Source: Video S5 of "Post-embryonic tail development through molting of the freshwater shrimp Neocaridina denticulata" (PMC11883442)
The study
The authors describe how the tail (a central telson bearing setae, plus uropods) develops between hatching and the first moult, using electron microscopy, staining of fixed tails and live confocal imaging. They also assemble a draft genome.

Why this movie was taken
To follow the tail continuously in one living larva. A larva about 3 h after hatching (if this is Video S5) was injected in the abdomen with fluorescent wheat germ agglutinin (CF555-WGA), a lectin. According to the paper it labels vessels, neurons, hemocytes and tissue contours, but not all cells. UV-cured resin on either side of the rear abdomen held the animal in a glass-bottom dish. Single greyscale panel; projection of confocal planes 2 µm apart, one stack every 20 min. The printed clock runs from 00:00:00 to 57:00:00 (h:min:s) from the start of imaging. Scale bar 50 µm. No genetic modification.

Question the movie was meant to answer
What do the labelled cells and the tissue of the tail do over time during this first stage, and does the shape or size of the tissue change?

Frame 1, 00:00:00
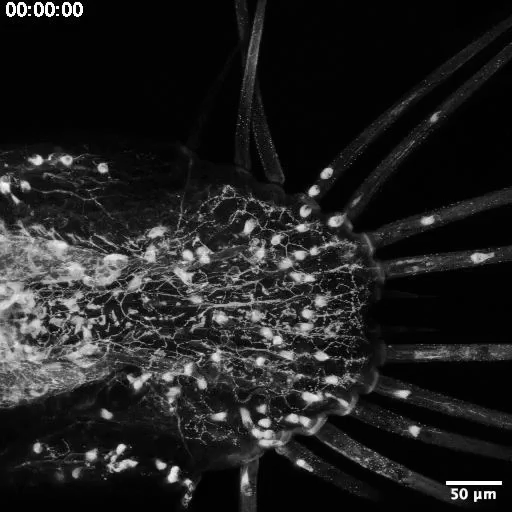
The tail of a newly hatched shrimp is a living epithelium enclosed in a cuticle, which can generally expand only to a limited extent between moults. Under that shell, crustacean epidermis can detach, reshape and secrete the next cuticle, and here the telson must prepare a tail fan with uropods. Circulation is open: hemolymph leaves the vessels and bathes the tissue, carrying hemocytes that patrol and repair. Injected WGA binds cell-surface and matrix sugars it can reach, so it shows only some of the cells. The movie asks whether these cells move and whether the tissue changes shape before the first moult.

At the start, the telson is a broad fan whose tissue reaches close to the scalloped margin where the setae attach. Compact, strongly labelled cells, probably hemocytes, are scattered through it and cluster near some setal bases. Several lie inside setal shafts, so those shafts are hollow and still hold living tissue or hemolymph space. Fine, beaded, branching processes run lengthwise toward the margin, probably neurites mixed with small hemolymph channels. The dense label toward the abdomen probably combines overlapping tissues with proximity to the injection. No tissue has visibly withdrawn from the setal margin, but one frame cannot show which cells are moving.

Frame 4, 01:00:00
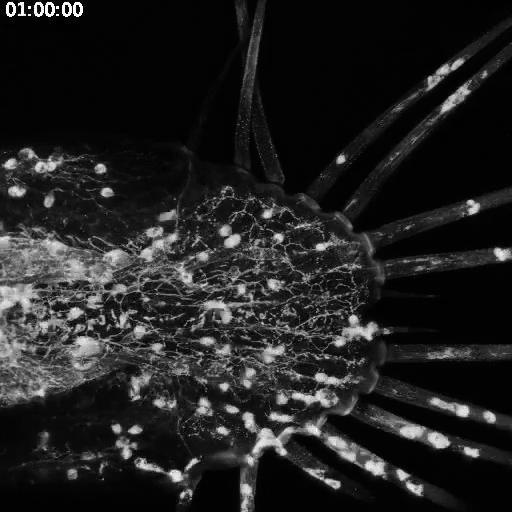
Hemocytes are redistributing through the tail's open hemolymph space and collecting in the setae, while the tissue around them holds still. Within 20 min, cells packed at several setal bases on one side give way to cells far out in the shafts, and by 1 h many shafts on the opposite side hold several cells where they held one or none. Blind-ended shafts would trap cells swept in by hemolymph, though crawling could contribute; 20-min gaps prevent tracking individuals. Cells at one setal base merge into a branched mass by 20 min that persists, and another cluster appears at the median margin only by 1 h. This could be hemocyte aggregation in response to injection or mounting, or cross-linking by WGA itself, which can agglutinate cells.

The branching network keeps its layout, supporting anchored neurites or channels rather than wandering cells. The telson tissue still reaches the setal bases, so no retraction or reshaping has begun.

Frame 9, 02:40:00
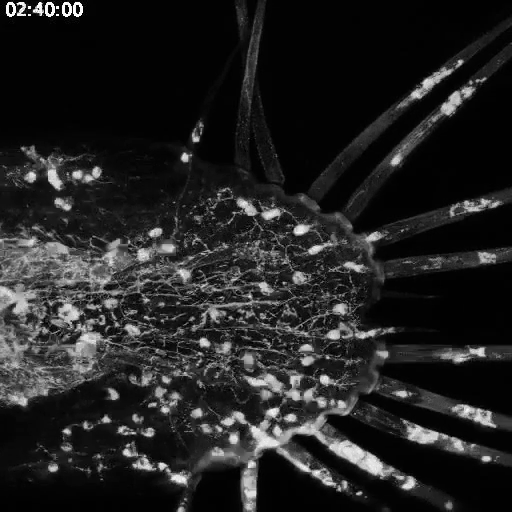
Hemocytes in the setae are shifting from loose passengers to a settled population. In many shafts, separate rounded cells give way to elongated masses with dark gaps, and the masses far out in the two long setae on one side stay nearly in place. This fits cells sticking, spreading and aggregating where flow is weak, though lectin cross-linking remains possible. Entry continues: a thin seta beside the telson–uropod junction, empty before, holds cells from 2 h 20 min.

In the telson, rounded cells occupy new positions in almost every frame, so the hemolymph space stays open to traffic. The mass joining several setal bases persists and thickens for a time, whereas the median cluster I called a possible aggregate loosens, leaving a few cells and an elongated strand in the adjacent fine seta. It was probably partly a temporary hold-up.

The main branched processes keep their positions and the tissue still reaches the setal margin, so cell traffic precedes any visible reshaping.

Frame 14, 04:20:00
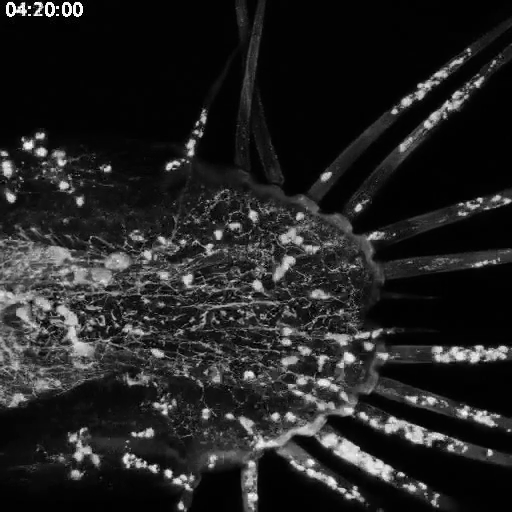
Hemocytes keep filling the setae, but the masses there now break up into beads instead of fusing further. The thin seta beside the telson–uropod junction goes from a couple of cells to a packed row, and the shaft nearest the midline fills with rounded bodies by 4 h 20 min. In the two long setae, smooth masses become strings of rounded, granular units around the same stretch of shaft. That weakens my reading of steady spreading and settling: retention holds up, but these cells probably round up again, although fragmentation or degranulation is also possible.

Cells in the telson remain mobile. A cluster near the heavily loaded margin peaks around 3 h 20 min, then disperses into smaller, separate cells, some in short rows leading toward setal bases. One uropod's clump likewise separates into round cells, so much of this adhesion is reversible, which argues against simple irreversible clotting.

The main lengthwise processes hold their positions and the speckled tissue stays near the setal bases. Beside the junction, however, a smooth band of diffuse label between tissue and cuticle becomes clearly brighter. Lectin could be collecting in a gap as epidermis starts to part from cuticle, though binding to cuticle-side matrix would look similar.

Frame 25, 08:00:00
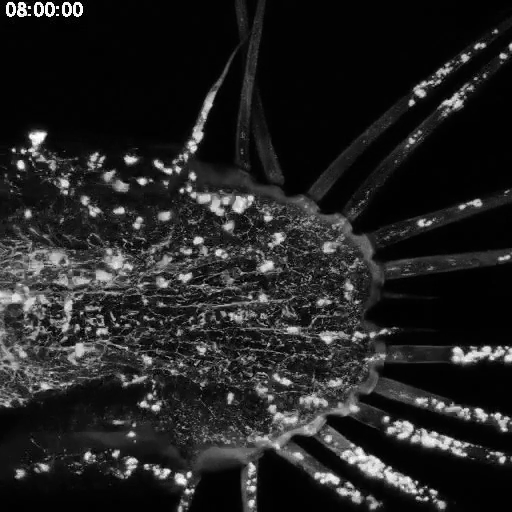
Hemocytes are leaving the setal bases, and those in the shafts now sit mostly farther out. Bases holding a few cells at 4 h 20 min are emptier by 8 h in several setae, and the packed column nearest the midline has its inner edge farther from the telson, mostly after 6 h. Slow outward transport could do this, as could inner cells returning while outer ones stay trapped. The masses are therefore less anchored than I suggested. Some setae thin out, whereas the thin seta at the telson–uropod junction fills with almost continuous label, perhaps from packed cells or released material.

Traffic shifts toward that side: its uropod gains scattered cells, and from 5 h 40 min hemocytes gather along the adjacent telson edge, forming a dense row by 8 h. Local adhesion or obstructed flow could hold them there.

The main lengthwise processes persist, but near that edge the fine branched network, already less continuous than at the start, breaks further into short pieces and speckles. Neurites or channels may be remodelling, or cells may be internalising the lectin. The smooth rim between tissue and cuticle brightens further, so epidermis is probably separating along the flank, although its border has moved in by only a few micrometres.

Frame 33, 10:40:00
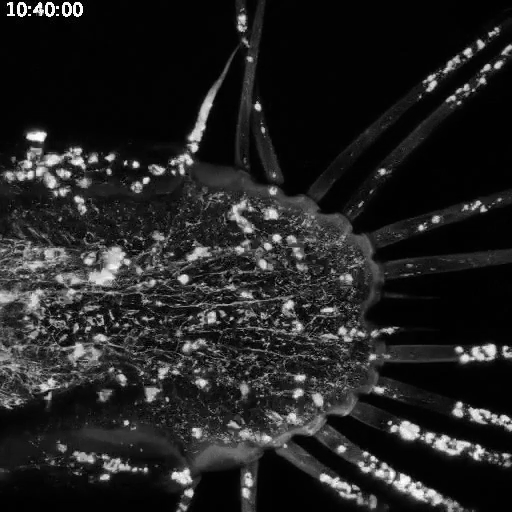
The hemocyte row along the telson edge proves to be a temporary hold-up. It stays dense until about 9 h, breaks up by 9 h 40 min, and leaves only small groups farther inside the telson by 10 h 40 min. As it dissolves, nearly empty setae just beyond that edge receive cells, first one shaft at 9 h 40 min, then a crossing neighbour. Some released cells probably entered them, though 20-min gaps hide the routes.

Hemocytes in the adjacent uropod leave the zone nearest the telson and crowd its outer side, while others form a large clump in the telson base from about 9 h 40 min. Adhesion or altered flow could concentrate them. Several setal masses shift farther outward, supporting slow outward transport; label in the thin junctional seta becomes smoother, perhaps from compaction or cell breakdown.

The curved branch near that edge is visible again, so it was probably obscured or weakly labelled, but the finer branches around it remain speckled. The smooth rim between tissue and cuticle reaches about four times its starting brightness beside the junction. That fits lectin collecting in a narrow space under the cuticle; the tissue border itself has moved in by less than 5 µm there.

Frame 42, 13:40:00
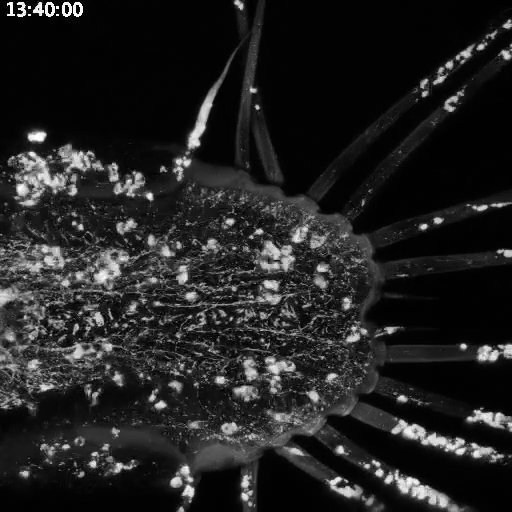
Hemocytes in the telson pass from dispersed traffic to local clumping. Until about 12 h they are mostly separate, and around 11 h 40 min to 12 h they appear across the junction-side telson and along the adjacent uropod's inner part. That zone then clears, while cells gather in the outer half of the telson: a cluster is visible by 12 h 40 min and is a large clump by 13 h 40 min, with another group across the midline. Reversible hemocyte adhesion or slow hemolymph flow could produce this, though WGA cross-linking remains possible. In the uropod, cells reassemble into lobed masses farther from the junction, so crowding there also comes and goes.

The setae receive few new cells. One of the two long shafts loses much of its column, and its neighbour keeps most of its own, so retention differs between shafts.

The telson base clump persists in looser form and the main lengthwise processes stay in place. The smooth rim under the cuticle stays bright, but the speckled border inside it barely moves in these 3 h, so the tissue holds its shape after the first sign of separation.

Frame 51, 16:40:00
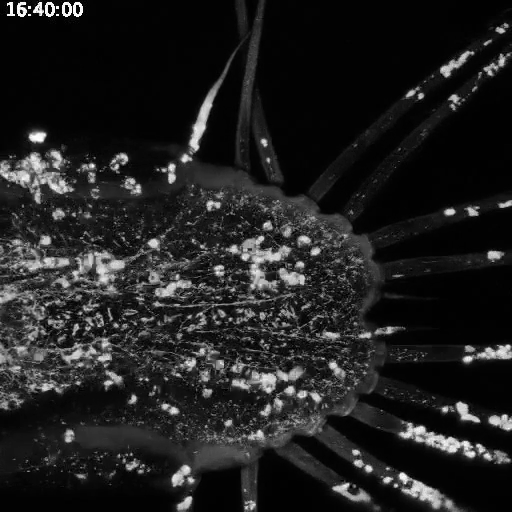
Hemocytes in the outer telson keep separating and regrouping at two preferred sites, one on each side of the midline. The clump seen at 13 h 40 min is already loose by 14 h. By 14 h 40 min a string of rounded cells spans the midline, then denser groups re-form on both sides around 15 h 20 min to 16 h and loosen somewhat by 16 h 40 min. Sites that outlast any one clump suggest hemolymph channels or sticky tissue surfaces that repeatedly slow passing cells; lasting clots or permanent WGA cross-links fit less well.

Exchange with the setae is modest and runs both ways: one packed column shifts slightly outward, while cells in a long junction-side shaft now sit closer to the telson. That weakens my idea of steady outward transport.

An oblique process running from the telson base clump toward the junction-side edge grows clearer from about 14 h 40 min, through better labelling or a small shift in the tissue. The smooth rim under the cuticle persists, and the speckled border inside it moves by only about 1 µm, so there is no further retraction in this interval.

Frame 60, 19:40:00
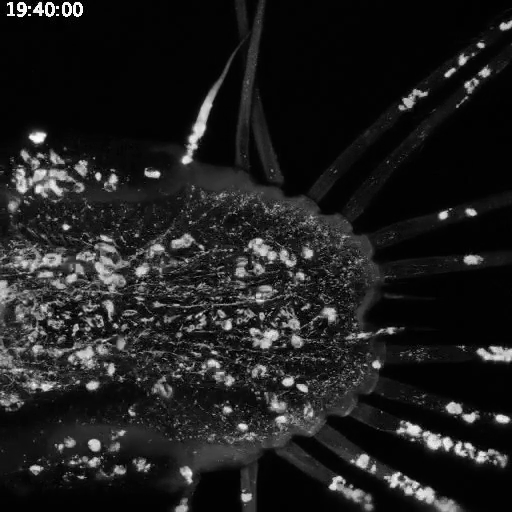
Hemocytes in the telson shift from two main clumps toward a looser, more even spread, and only one of the preferred sites holds up. The junction-side group loosens but stays in place throughout. Across the midline, cells gather nearer the heavily loaded setal bases by 17 h 40 min, then thin out, while a small group forms closer to the midline by 19 h 20 min. Fixed channels or sticky surfaces may therefore explain the first site better than the second.

Many cells in the telson base and adjacent uropod now have separate outlines with dark centres. They have probably come apart and flattened, with WGA in the cell periphery or granules around an unlabelled nucleus or vacuole. The opposite uropod gains larger rounded cells.

Setal exchange still runs both ways: cells in a long junction-side shaft and a shorter neighbour sit closer to the telson, while another column shifts outward. The main lengthwise processes hold position, but the speckled border along the junction-side flank begins to draw inward, by about 2 µm, widening the smooth rim under the cuticle. This is probably the start of a new phase of epidermal withdrawal.

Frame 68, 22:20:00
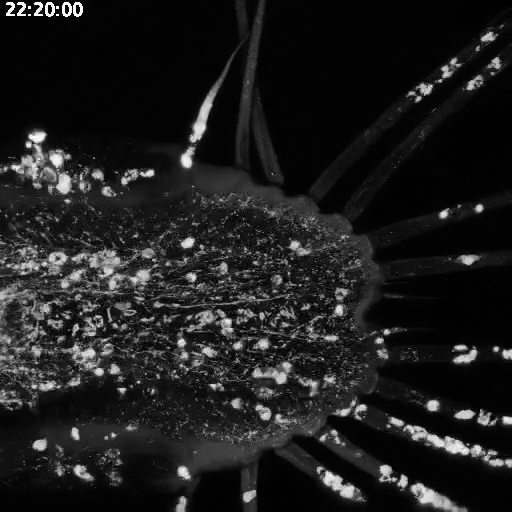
Hemocytes in the telson drain away from the junction-side site and build up toward the heavily loaded setae. The junction-side group breaks into scattered cells by about 20 h 40 min and does not properly re-form, so the site I thought might have fixed channels or sticky surfaces is also temporary. Cells appear at the opposite setal bases from about 21 h, and a group gathers just inside them by 22 h. New entry from the telson is likely, though return from the shafts could contribute. Shifting hemolymph flow could explain this better than fixed traps.

In the junction-side uropod, the hollow-looking cells give way to compact, rounded ones, so that flattening was probably reversible. Small outlined profiles near the telson midline, by contrast, stay fixed while hemocytes pass; they are probably resident cells or tissue contours.

The strand in the fine median seta thins into beads after 21 h, perhaps through cell departure or process remodelling. Along the junction-side flank the speckled border retreats another 2–3 µm from the cuticle and fixed structures next to it shift toward the midline as well. The epidermis is therefore slowly narrowing under an unchanged cuticle, rather than merely losing label at its edge.

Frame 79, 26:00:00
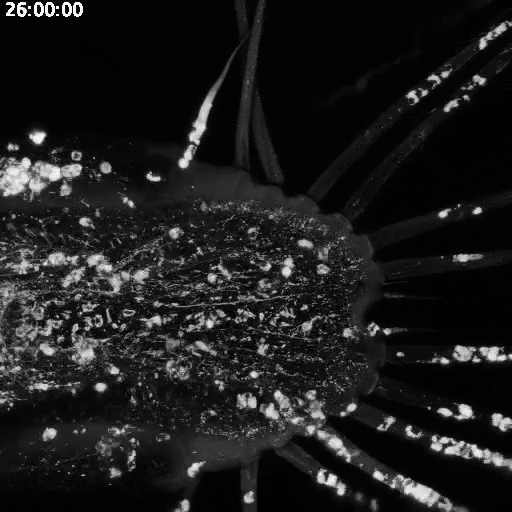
Hemocytes keep cycling between dispersal and clumping, and the strongest gathering returns to the heavily loaded side of the telson. The group inside those setal bases breaks up by 23 h 40 min and some cells lie in an arc inside the margin at 24 h. A larger, lobed cluster forms by 25 h 20 min and, by 26 h, runs almost continuously into one seta, whose base has filled. Cells are probably being carried or crawling from telson to shaft and crowding at the narrow entrance. The neighbouring packed column loosens at its inner end, while cells in a long junction-side shaft shift closer to the telson, so exchange remains shaft-specific.

The junction-side uropod's cells spread toward the telson at 23 h, then regroup and form a much larger clump by 26 h, through adhesion, new arrivals or both. The telson base clump changes shape but stays put beside the oblique process, suggesting longer-lasting attachment there.

Meanwhile the telson epidermis pulls away from its cuticle faster than before. The junction-side border retreats about 5 µm in under 4 h, and the smooth rim widens while the cuticle keeps its outline. The outlined midline profiles hold position, so the tissue is narrowing toward the midline.

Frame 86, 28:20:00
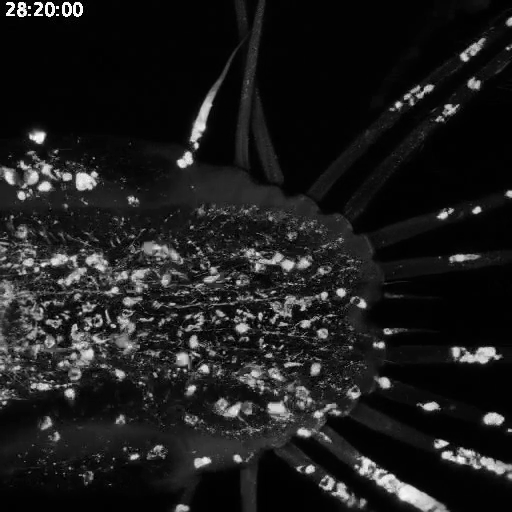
Hemocytes break up the crowd at the entrance to the heavily loaded setae and spread back through the telson. The cluster still runs into its seta at 26 h 20 min, but by 26 h 40 min it has loosened and many separate cells, some with dark centres, lie across that half of the telson. It regathers just inside the bases by 27 h 20 min, then opens out again and survives as small groups at 28 h 20 min. Reversible adhesion under changing hemolymph flow probably explains this better than plugging.

That seta's base largely empties while its outer column stays dense. Cells there probably moved outward or returned to the telson, so the crowding I described was a brief jam. In the two long junction-side setae, cells again lie closer to the telson, so exchange still differs between shafts. The junction-side uropod's clump also separates into rounded cells.

The telson epidermis keeps withdrawing: its junction-side border retreats another 4 µm or so, leaving a smooth, widening gap under the cuticle. By 28 h 20 min several compact cells lie in that gap, against the cuticle beside the heavily loaded setae and near the median notch. They are probably hemocytes now outside the retreating tissue.

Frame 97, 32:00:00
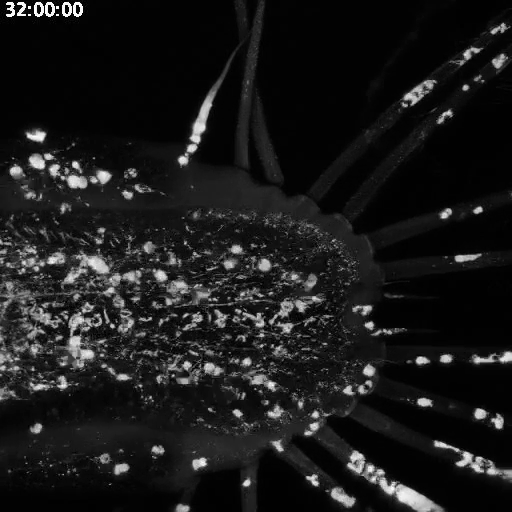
Hemocytes keep the telson in a cycle of brief gathering and dispersal, with no site holding them for long. The groups inside the heavily loaded setal bases thin out by 29 h. A cluster then appears near the midline at 29 h 40 min, becomes a slanting row by 30 h and is gone by 30 h 40 min. A chain toward those bases at 31 h 20 min is again broken up by 32 h. Narrow hemolymph paths with weak cell–cell adhesion could align cells this way.

Outside the tissue, cells collect in the gap between the retreating epidermis and the cuticle, forming a broken row along the heavily loaded and median margins. Some stay mobile there: a cell in the gap at 28 h 20 min is probably the one inside the neighbouring empty seta by 29 h. Some setal traffic therefore no longer has to come from the telson's hemolymph. The packed column nearest the midline splits into separate cells, two nearer the telson. In the junctional seta, basal label resolves into beads, favouring packed cells over released material there.

The junction-side border retreats a further 3–4 µm. The junction-side uropod's clump also loosens; one tapered cell there may be crawling. The outlined midline profiles stay fixed, supporting resident structures.

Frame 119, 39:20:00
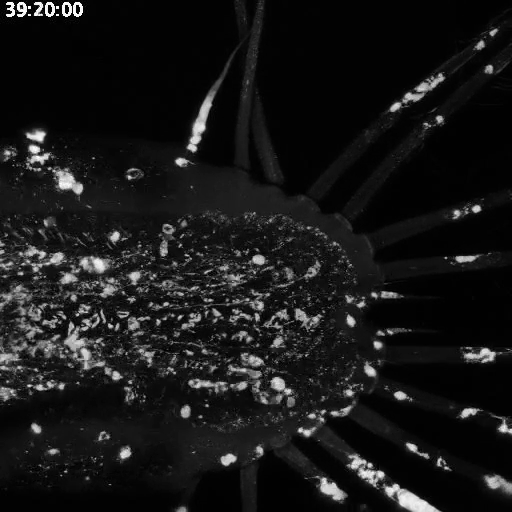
Hemocytes clear from much of the junction-side telson and build their longest-lasting recent gathering near the heavily loaded setae. Rounded cells are widespread at 33–34 h, but they collect in the outer telson on that side by 35 h 40 min. The group reshapes without dispersing, and by 39 h 20 min it includes lengthwise rows beside a large round cell. Reversible adhesion within narrow hemolymph paths could explain this, and it qualifies my statement that no site holds cells for long.

Separate cells now line most of the median margin, in the gap between tissue and cuticle, and the adjacent fine seta gains basal label by 37 h, perhaps by cell entry from that gap. The shaft nearest the midline loses its inner cells as its column compacts farther out, while cells in two neighbouring shafts and both long junction-side setae lie closer to the telson.

The telson epidermis goes on shrinking within the fixed cuticle. Its junction-side border retreats another 4–5 µm and its median edge also draws back, leaving a broad smooth rim. Flank structures move toward the midline with the border, whereas the curved midline profiles keep their places across the width. The tissue is converging, not just fading at its edge.

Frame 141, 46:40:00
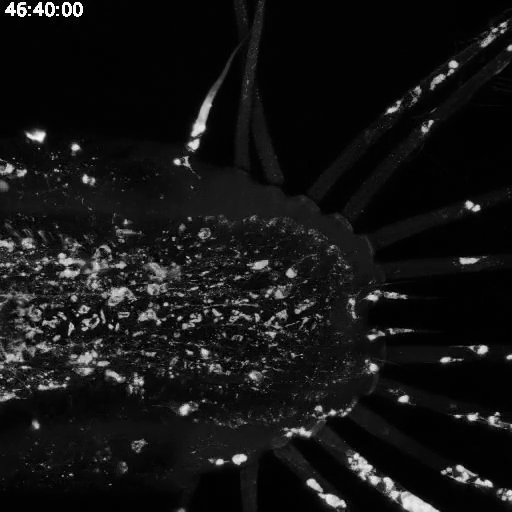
Hemocytes give up the gathering near the heavily loaded setae, while the retraction of the telson tissue slows almost to a halt. The rows and large round cell are gone by 40 h 40 min; rounded cells briefly regroup there at 45 h 20 min and thin out again by 46 h 40 min. A clump in the telson base on the junction side lengthens at about 41 h 40 min and later opens into separate, spread patches, so adhesion remains reversible. One long junction-side seta spreads its column farther outward, and the shaft nearest the midline splits its mass into separate cells.

The speckled tissue border along the junction-side flank moves inward by only about 2 µm in 7 h, and now lies nearly 30 µm inside its starting position. That fits epidermis that has largely withdrawn from the cuticle and taken up its pre-moult shape. In other crustaceans at this stage, a new cuticle covers the epidermis and the old one stands off across an ecdysal space (PMC3335404).

Fine strands now trail from the junctional seta's base and run near the median setae. They could be extensions of cells in the gap or stretched neurites. The curved midline profiles keep their arrangement.

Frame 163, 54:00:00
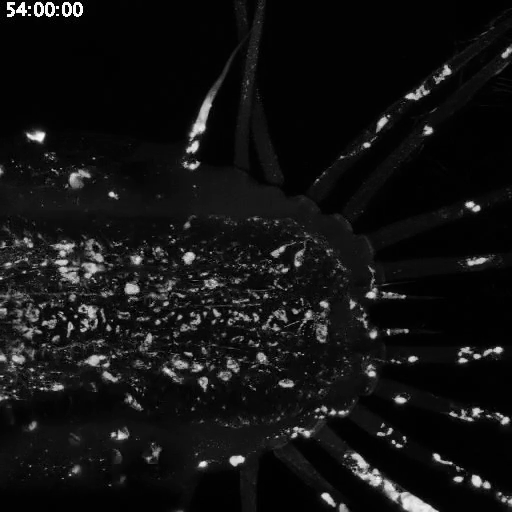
Hemocytes keep circulating and regrouping, while the withdrawal of the telson epidermis does not clearly advance. The speckled tissue border stays about the same distance inside the cuticle margin, so the retraction is essentially complete.

At the junctional seta's base, the branched body lengthens by 50 h 20 min, then becomes compact and loses its fine strands. I therefore now favour a hemocyte with temporary extensions over a stretched neurite there.

In the telson, a chain arches from the base clump toward the midline at 48 h and breaks up, while rounded cells repopulate the heavily loaded half from about 51 h 40 min. The curved midline profiles stay fixed. One long junction-side seta sends cells toward its base, and a heavily loaded neighbour gains cells closer to the telson. These cells lie outside the withdrawn tissue border, so they are probably moving within the shaft and the gap under the cuticle rather than exchanging with the telson. The junction-side uropod holds a large rounded body from 51 h 40 min that later looks indented, perhaps a swollen hemocyte or tight aggregate.

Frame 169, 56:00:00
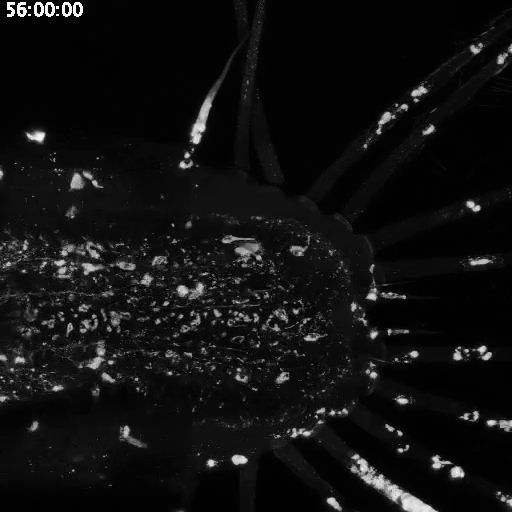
Hemocytes thin out in part of the telson during the last hour, probably swept along by hemolymph rather than crawling. The heavily loaded half carries a shifting row of rounded cells, which bunches into a clump at 55 h 40 min and is nearly gone 20 min later. The junction-side base clump also shrinks in that last step. The loss is mainly in the inner telson, which also dims overall; the outer half changes little. Smeared profiles appear near the midline at 55 h 40 min and in the junction-side half at 56 h, suggesting cells that moved while the stack was being scanned. Some may have drained toward the abdomen, though their exit is not visible. The heavily loaded side's uropod also has fewer cells.

The smooth rim under the junction-side cuticle loses about a fifth of its brightness between 55 h 20 min and 56 h, after hours of near constancy, while a packed setal column does not dim. Fluid may be starting to leave or dilute in the gap.

In one long junction-side seta, the cell masses separate into rounded units and the thin basal label disappears. The packed columns elsewhere largely stay.

The curved midline profiles and speckled tissue border hold position: these changes are not accompanied by visible reshaping or further retraction.

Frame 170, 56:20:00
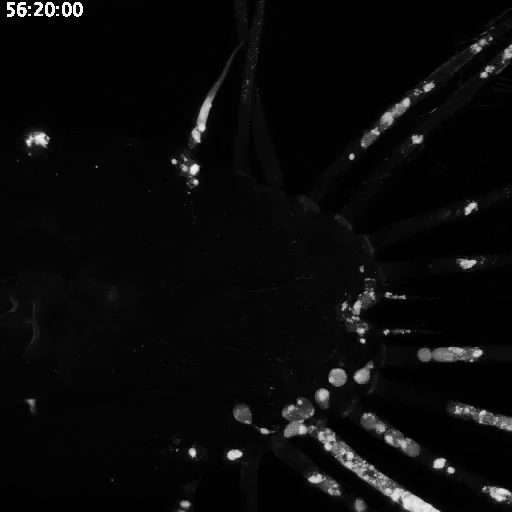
The larva has almost certainly moulted, pulling its living tail out of the old cuticle within one 20-min interval. Nearly all telson tissue disappears at once, including the long-fixed midline profiles, lengthwise processes and speckled border, while the cuticle margin and setae stay in place and sharp. That argues against focus loss, and mass lysis would probably leave more debris. The withdrawal itself falls between frames. The smooth rim label along the junction-side flank vanishes too, so it belonged to fluid or material between epidermis and cuticle, or to the departing surface, rather than to the old cuticle.

The cells left in the setae, along the margin and in a few uropod clumps must have been outside the departing epidermis; many had already been lying in the gap. The smeared profiles at 56 h may have reflected pre-moult movements more than ordinary hemolymph flow.

Many abandoned cells are now large, smooth spheres, about 15 µm across along the margin, or swollen columns, some reaching back to the setal bases. They probably swelled osmotically as fresh water entered the shed cuticle, with inward pull from the withdrawing tissue also possible. A tethered, teardrop-shaped body near the margin fits such pulling.

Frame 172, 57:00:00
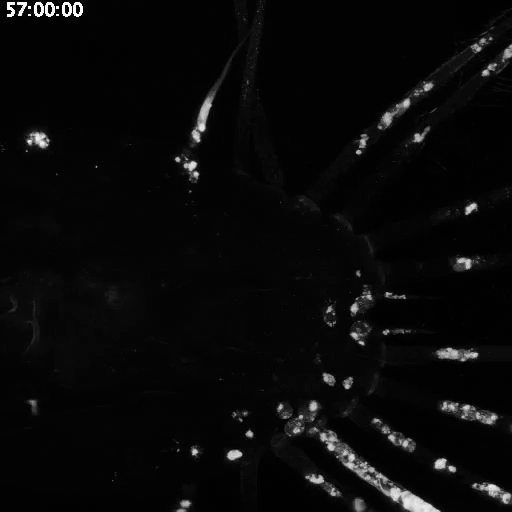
The cells left in the shed cuticle are probably dying, their membranes giving way after osmotic swelling. By 56:40 most of the large smooth spheres near the heavily loaded setae have collapsed into smaller, granular remnants. A sphere at the inner end of one setal column is gone, and neighbouring columns have shrunk into beaded masses. Loss of diffuse label while bright granules remain fits leakage of cell contents, with WGA kept on granules or membranes, though volume recovery or bleb retraction is possible. The teardrop-shaped body also crumples into specks, so swelling and rupture explain it better than the pulling I favoured.

Change then slows sharply: most remnants look alike at 56:40 and 57:00, although one median-side setal cell gains a dim, rounded bulge. Two columns sit slightly closer to the telson, probably by passive settling.

No telson tissue returns and the empty cuticle margin stays put, supporting a completed moult. The new tail lies out of view, so its final shape cannot be judged here.

